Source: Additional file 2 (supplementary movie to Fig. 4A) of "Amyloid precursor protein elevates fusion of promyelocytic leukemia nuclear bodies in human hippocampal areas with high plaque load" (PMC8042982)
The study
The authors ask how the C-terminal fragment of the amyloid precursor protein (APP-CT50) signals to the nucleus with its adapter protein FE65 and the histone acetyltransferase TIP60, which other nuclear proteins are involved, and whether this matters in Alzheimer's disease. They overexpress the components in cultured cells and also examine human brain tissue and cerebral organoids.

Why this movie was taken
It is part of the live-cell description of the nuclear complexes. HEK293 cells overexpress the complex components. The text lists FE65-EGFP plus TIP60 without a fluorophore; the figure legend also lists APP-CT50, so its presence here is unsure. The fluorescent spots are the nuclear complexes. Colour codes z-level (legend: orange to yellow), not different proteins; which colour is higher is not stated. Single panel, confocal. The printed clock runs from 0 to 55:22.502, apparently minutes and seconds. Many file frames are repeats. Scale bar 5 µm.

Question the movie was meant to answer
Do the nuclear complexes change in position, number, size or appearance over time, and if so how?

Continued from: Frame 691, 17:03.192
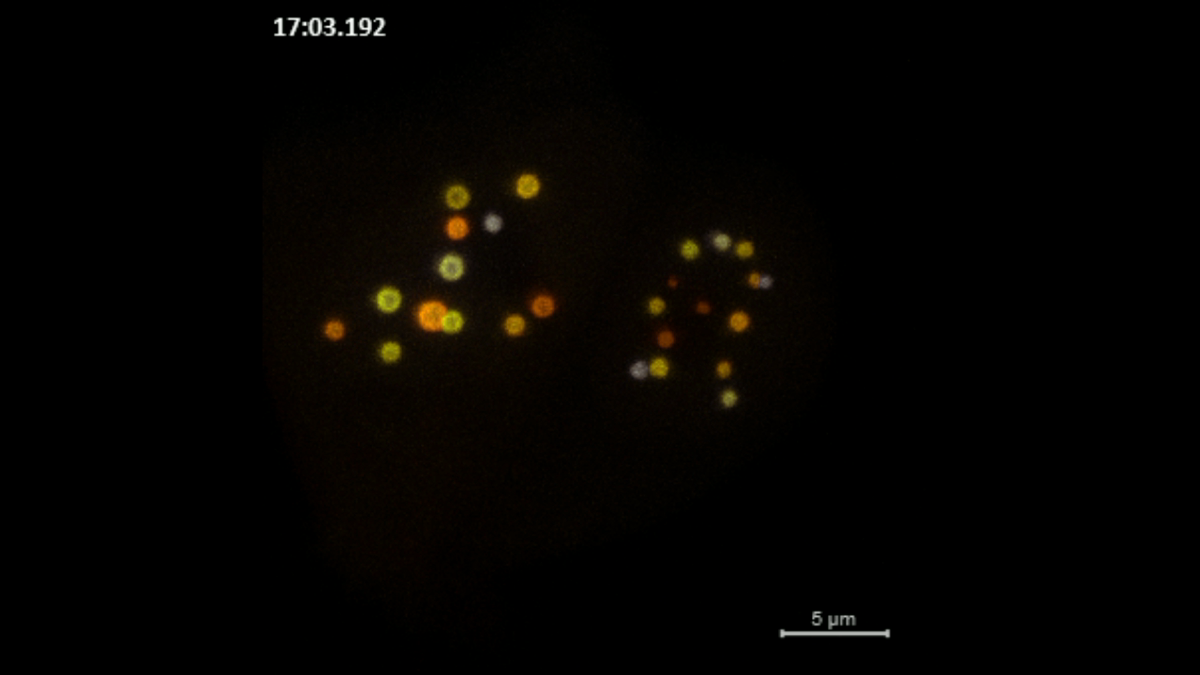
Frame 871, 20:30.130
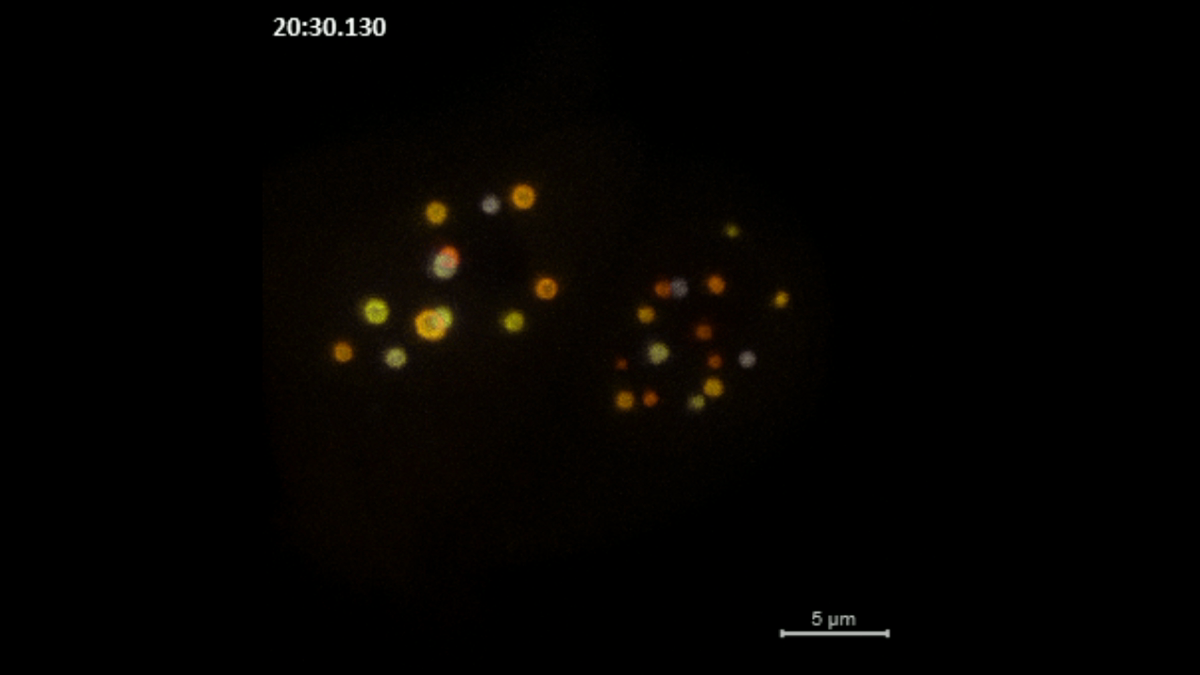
The smaller group's nucleus makes its largest rolling turn so far, fastest between about 17:37 and 19:21. By best matching, FE65 complexes at one depth extreme sweep about 3.4 to 5 µm toward one side, while one at the opposite extreme travels about 4 µm the other way. Several change depth as they go, as expected of bodies carried by a turning nucleus. Complexes that pass across one another reappear separately, so these crossings were not fusion.

A faint complex emerges at this group's edge by 19:21, restoring the count of 15. It probably rolled into view and may be the one lost before 14:22, though new assembly is possible.

The larger group moves mainly after 19:21, its complexes shifting up to about 1.5 µm. One dims and recovers, probably through depth movement. Another pair closes from about 1.8 to 0.4 µm, but its partners remain distinguishable at different depths, as do the largest complex and its neighbour. All 12 persist without obvious growth or confirmed fusion.

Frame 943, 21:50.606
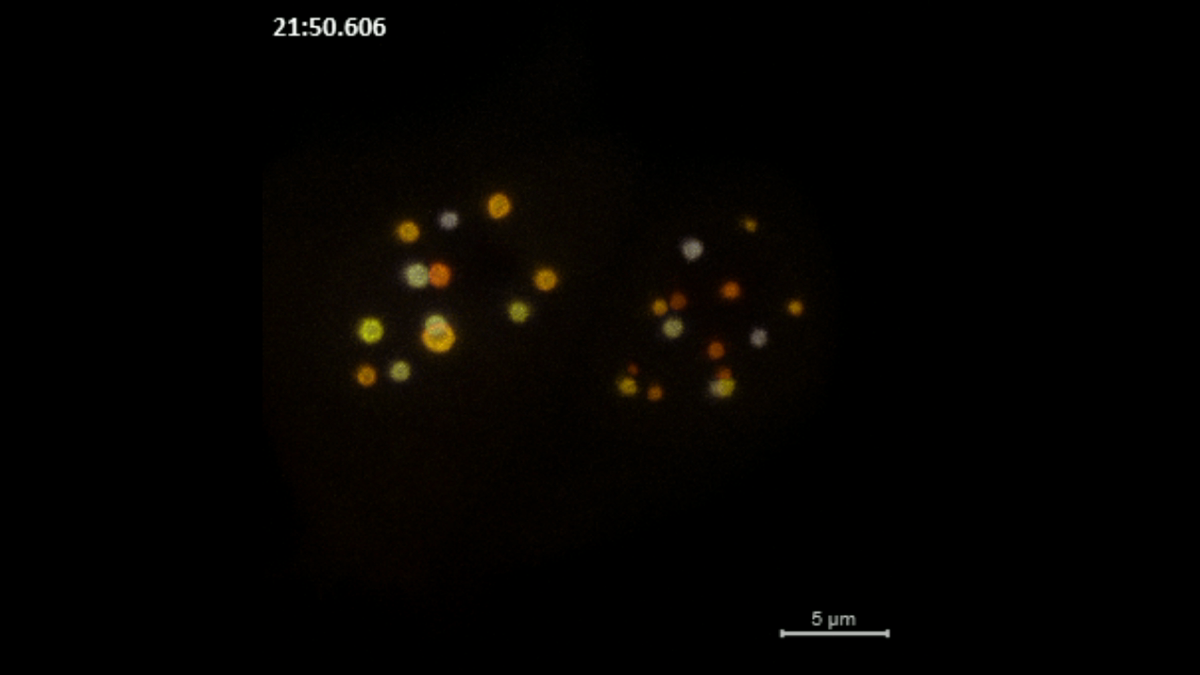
Both nuclei keep turning, but in different ways. In the smaller group, the pattern fits the nucleus rolling as one body: FE65 complexes at one depth extreme move about 1.1 to 1.9 µm one way, while several at the other shift 0.7 to 1 µm, partly in the opposite direction. At the leading edge the outermost complex changes depth toward the second extreme, while several at the trailing edge shift toward the first. The fastest travel falls between about 20:53 and 21:27.

The larger group resumes its in-plane turn, with depth-dependent shear added. Its strongest movement comes later, and one upper complex covers almost half of its 2.1 µm path in the last 11 seconds.

Crossings still do not become mergers. The largest complex's neighbour passes almost centrally over it and emerges on another side; the pair previously 0.4 µm apart opens to about 1.1 µm. In the smaller group, another pair crosses and separates, while three complexes newly overlap but remain distinguishable by depth. All 27 persist without obvious growth.

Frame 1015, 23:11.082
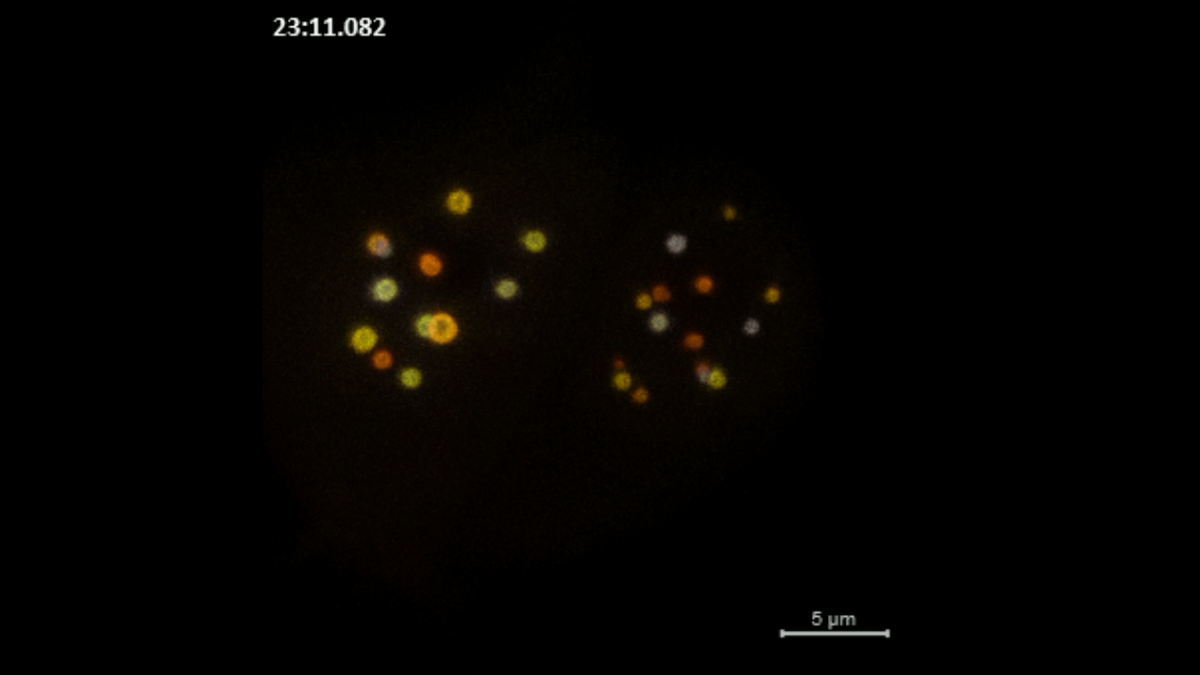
The larger group's nucleus now makes the clearer turn, combining in-plane rotation with tilt. Upper FE65 complexes move about 1.5 to 1.9 µm toward the outer flank, those facing the smaller group rise 1.2 to 1.9 µm and lower ones swing the opposite way, while the largest shifts only about 0.4 µm. The facing flank moves toward one depth extreme as several complexes on the outer and lower flanks move toward the other. One upper complex near a depth extreme travels about 3.4 µm, outpacing its neighbours, as shear would predict.

The smaller group mostly translates 0.4 to 1.25 µm toward the larger group, mainly between 22:13 and 22:36. The nearly stationary largest complex argues against stage drift, so this nucleus is probably shifting with only slight rolling.

A touching pair in the larger group parts from 1.1 to 2.4 µm, and another makes brief contact then separates. The fast complex now overlaps a neighbour at another depth. A tiny complex in the smaller group is briefly hidden, then returns. All 27 persist without visible fusion or growth.

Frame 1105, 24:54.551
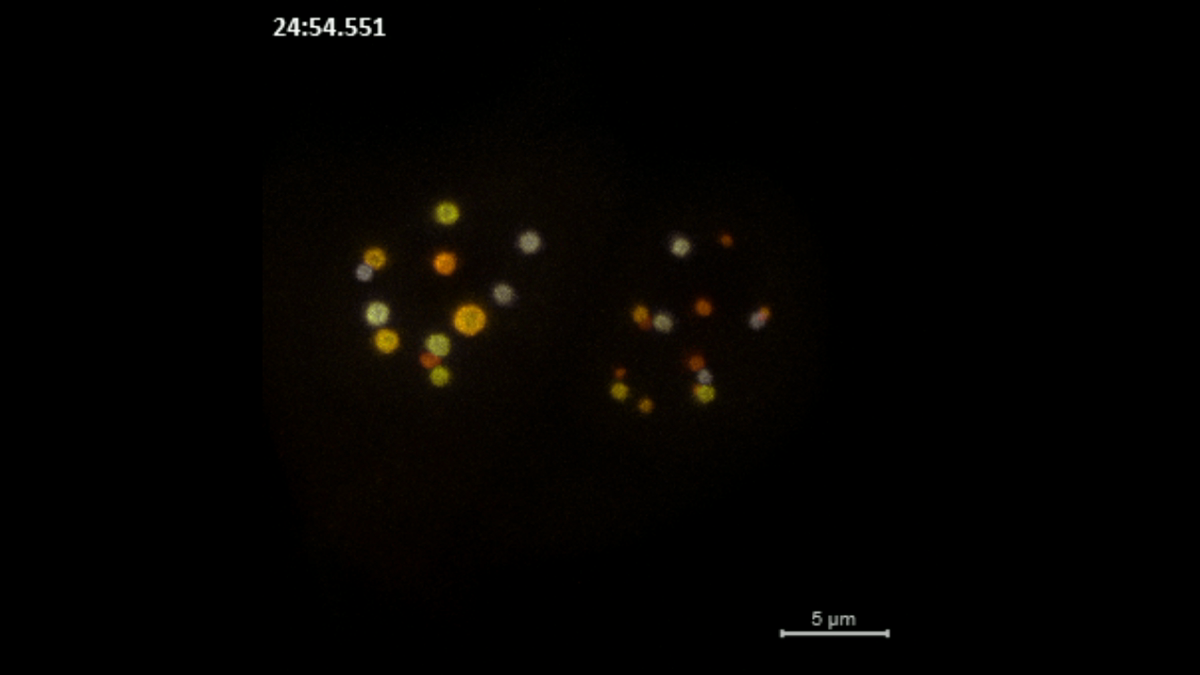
The larger group's nucleus keeps turning in plane and tilting. Its upper FE65 complex moves about 0.8 µm toward the outer flank, outer-flank ones swing down up to 1.2 µm, and lower ones move 1 to 2.2 µm toward the smaller group. Complexes facing that group barely move in plane but continue toward one depth extreme, while one on the lower outer flank shifts the other way. The previously near-stationary largest complex now travels about 1.2 µm, so it was not a fixed pivot.

The smaller group shifts from translating to rolling. Complexes near one depth extreme move about 1 to 1.6 µm while those at the other move less than 0.4 µm, with a burst between 24:20 and 24:43.

The largest complex and its neighbour part from 0.8 to about 1.9 µm, and a stacked upper pair slides side by side. New overlaps, including a three-complex chain, still join different depths. All 27 persist, showing again that crowding alone rarely produces fusion here.

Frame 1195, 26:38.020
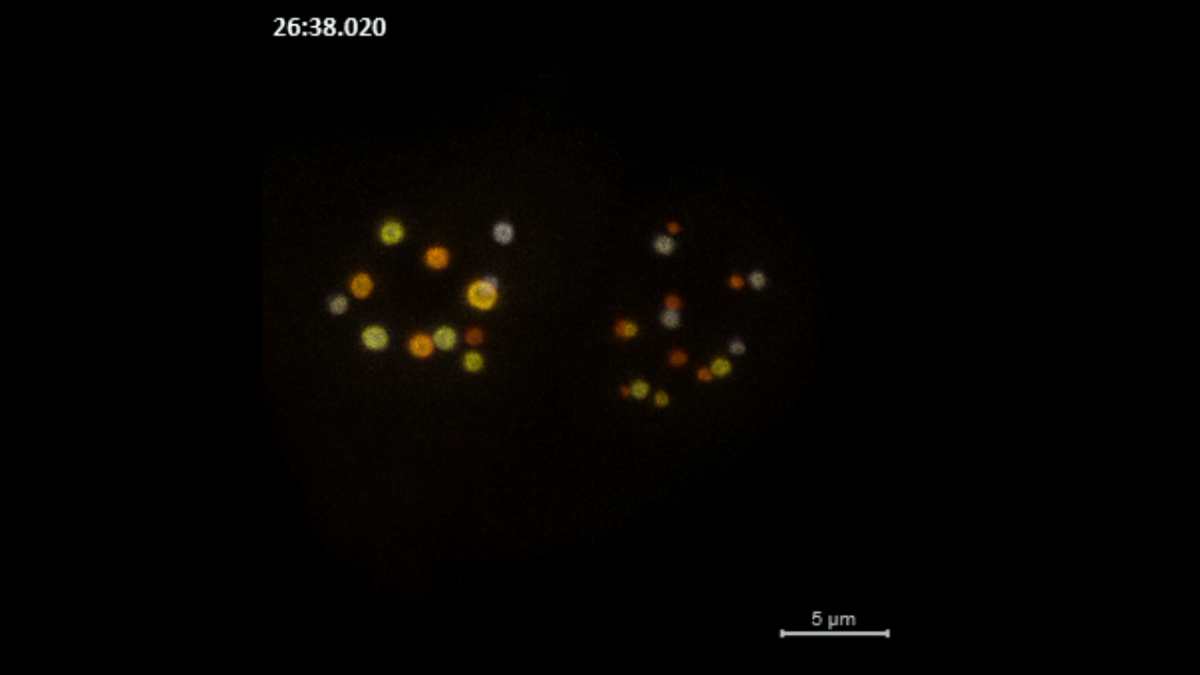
Both nuclei now turn in the same sense within the imaging plane while rolling in opposite senses. The larger group is close to pure rotation: its upper FE65 complex travels about 2.7 µm toward the outer flank, the outer-flank ones swing down, the lower ones move up to 2.4 µm toward the smaller group, and the average position hardly changes, so stage drift cannot explain it. Two lower neighbours at different depths move 0.4 and 2.4 µm, showing added shear. This group moves most before 25:17 and again after 26:03. The smaller group turns mainly after 26:03, when its upper complex covers about 2 of its 2.5 µm.

In the smaller group one pair stacks almost completely, then reappears about 1 µm apart on swapped sides, and a tiny complex is briefly hidden before returning. The larger group's three-complex chain opens. The largest complex's neighbour overlaps it again, at about 0.6 µm, but remains distinct in depth. All 27 persist without confirmed fusion or obvious growth.

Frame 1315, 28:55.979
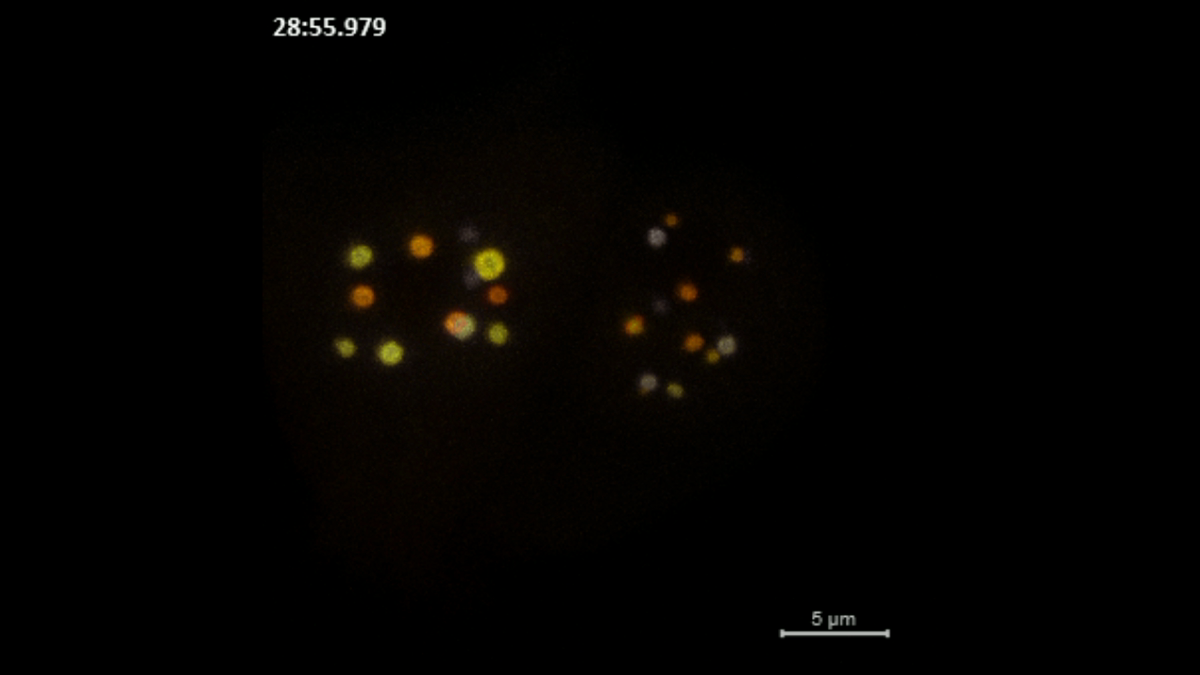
The larger group's nucleus keeps rotating in plane, mostly after 27:24, and tilts further. Its upper and outer FE65 complexes swing round by up to about 2 µm and those facing the smaller group rise 1.8 to 2.2 µm, yet the average position shifts only about 0.2 µm. Two complexes near one depth extreme dim strongly while the lower outer-flank ones shift away from it, so they are probably being carried out of the imaged volume rather than dissolving.

The smaller group rolls, its complexes at opposite depth extremes moving roughly 0.5 to 1 µm in opposing directions. Most also shift the same way in depth; several fade at the extreme and some recover, suggesting rocking.

The largest complex's neighbour crosses it and emerges intact. Another pair in the larger group closes from about 1.1 to 0.3 µm but remains distinct in depth. One pair in the smaller group now looks single; having overlapped and reopened earlier in this interval, it is probably stacked again. No fusion or growth is confirmed.

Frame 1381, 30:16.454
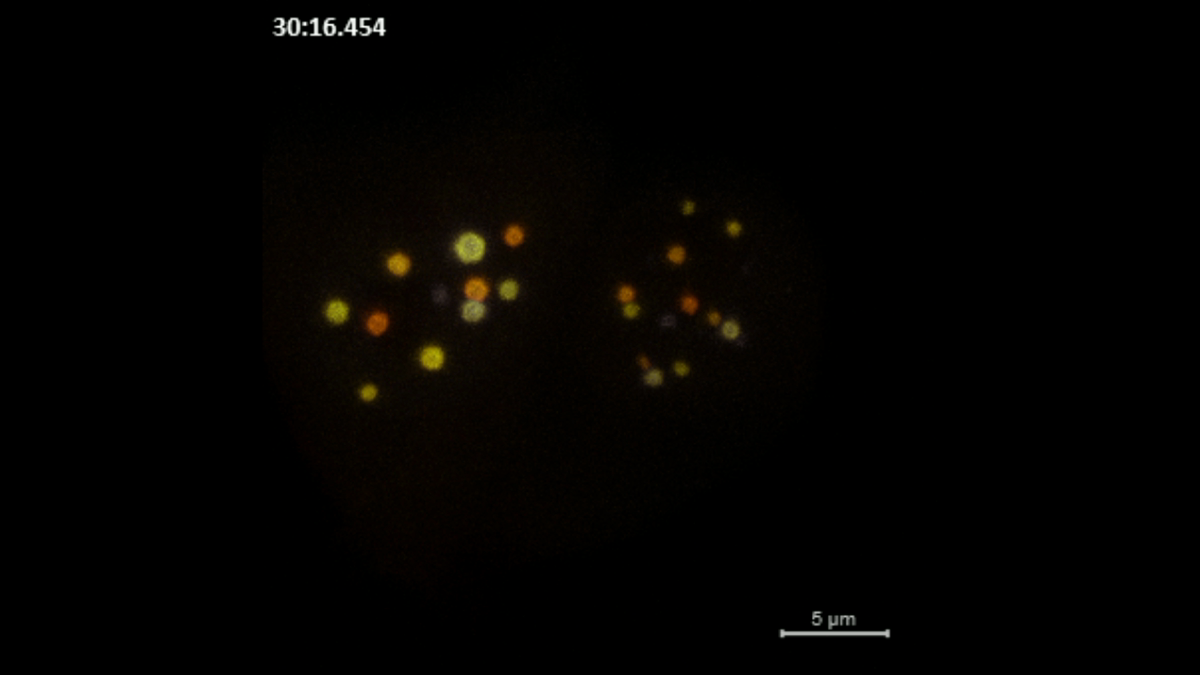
The two nuclei turn at different times, so each is probably driven independently. The larger group rotates in plane by roughly 30 to 45°: its FE65 complexes swing up to about 2.9 µm while their average position shifts only about 0.2 µm. It turns mainly before 29:18 and after 29:53. The smaller group rolls mostly in between, from 29:30 to 29:53. Its complexes at one depth extreme travel about 1.3 to 1.8 µm, those nearer the other 0.3 to 0.8 µm, and a faint one at that second extreme moves backwards.

One complex disappears from each group after dimming at the same depth extreme. Neighbouring complexes, including the largest, shift toward that extreme as others shift away, so tilt out of the imaged volume is likelier than dissolution.

The smaller group's apparently single pair reopens to about 0.85 µm, confirming that it was stacked. The larger group's close pair parts from 0.3 to 1 µm, both intact. No fusion or growth is evident.

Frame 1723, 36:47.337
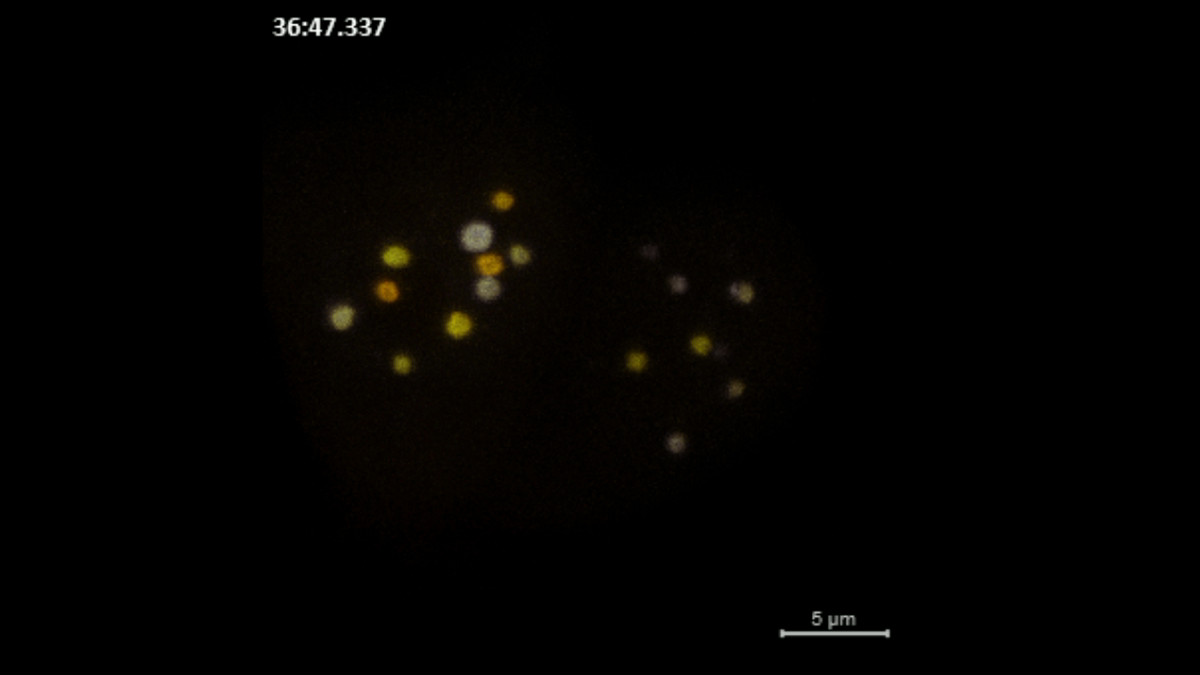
The smaller group's nucleus makes its largest roll, and in reverse. Its FE65 complexes keep much the same layout until about 33:31, then spread into a rough ring by 34:40. Those near one depth extreme now sweep up and away from the larger group, against the sense of the big roll before 20:30. A tiny complex can be followed throughout: from the lower edge it crosses the centre at that extreme and reaches the upper edge, about 7 µm in 2.5 minutes, shifting toward the opposite extreme. This is how a body on a turning surface should move, so the complexes may lie along the nuclear periphery.

The larger group turns more gently: lower complexes and those facing the smaller group mostly move about 1.2 to 2 µm, while two outer ones move about 0.35 µm.

Most complexes end nearer the same depth extreme. Visible numbers fall from about 13 to 8 or 9 in the smaller group and 11 to 10 in the larger. As upper complexes of the smaller group fade at that extreme, others emerge faintly from it at the lower edge and brighten, so rotation out of and into the imaged volume explains most of the turnover, possibly aided by focus drift.

FE65 no longer marks a rim. Rim and core are nearly equally bright in the large bodies at all depths, with outer edges still sharp, so simple blur is unlikely. In the larger group, the largest and an overlapping neighbour remain distinct in depth, without fusion.

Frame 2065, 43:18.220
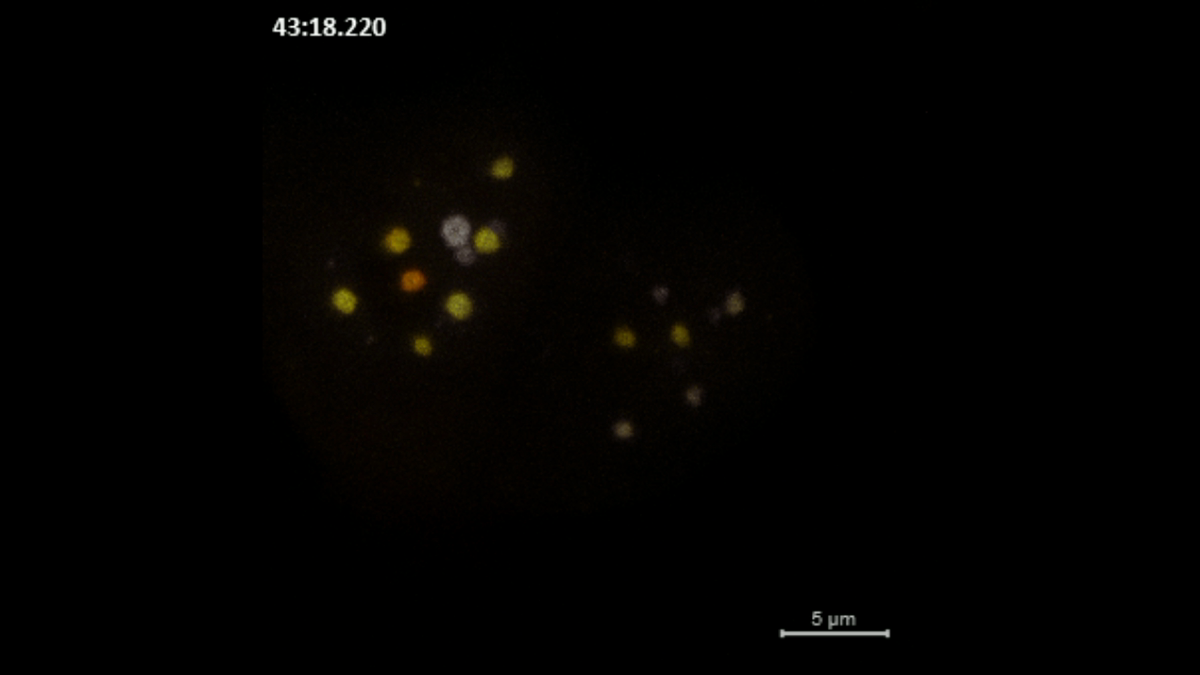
Both nuclei now turn more gently, and they still carry their FE65 complexes intact. Over six and a half minutes most complexes in the larger group make a net move of only 0.75 to 1.9 µm, distances they often covered in one or two minutes before. Those on its outer flank and those facing the smaller group change depth in opposite directions, so this nucleus is tilting, which focus drift alone cannot explain. In the smaller group the lower complexes swing 2 to 2.6 µm toward the larger group while most upper ones move less than 1 µm, as in a slow in-plane turn plus translation.

All 10 earlier complexes in the larger group persist. One parts from a neighbour, overlaps it again, then ends beside the largest complex at apparently similar depth, still separate, so even close contact need not bring fusion. In the smaller group a touching pair looks like one round body by about 39:05, but by 40:37 a fainter body slides out again from the same place. It is probably the hidden partner, so this was stacking rather than fusion.

Several barely visible specks appear in the larger group. Some lie near a depth extreme and may be returning complexes; one at middle depth, seen from about 40:02, could be a small new assembly, but it does not clearly grow.

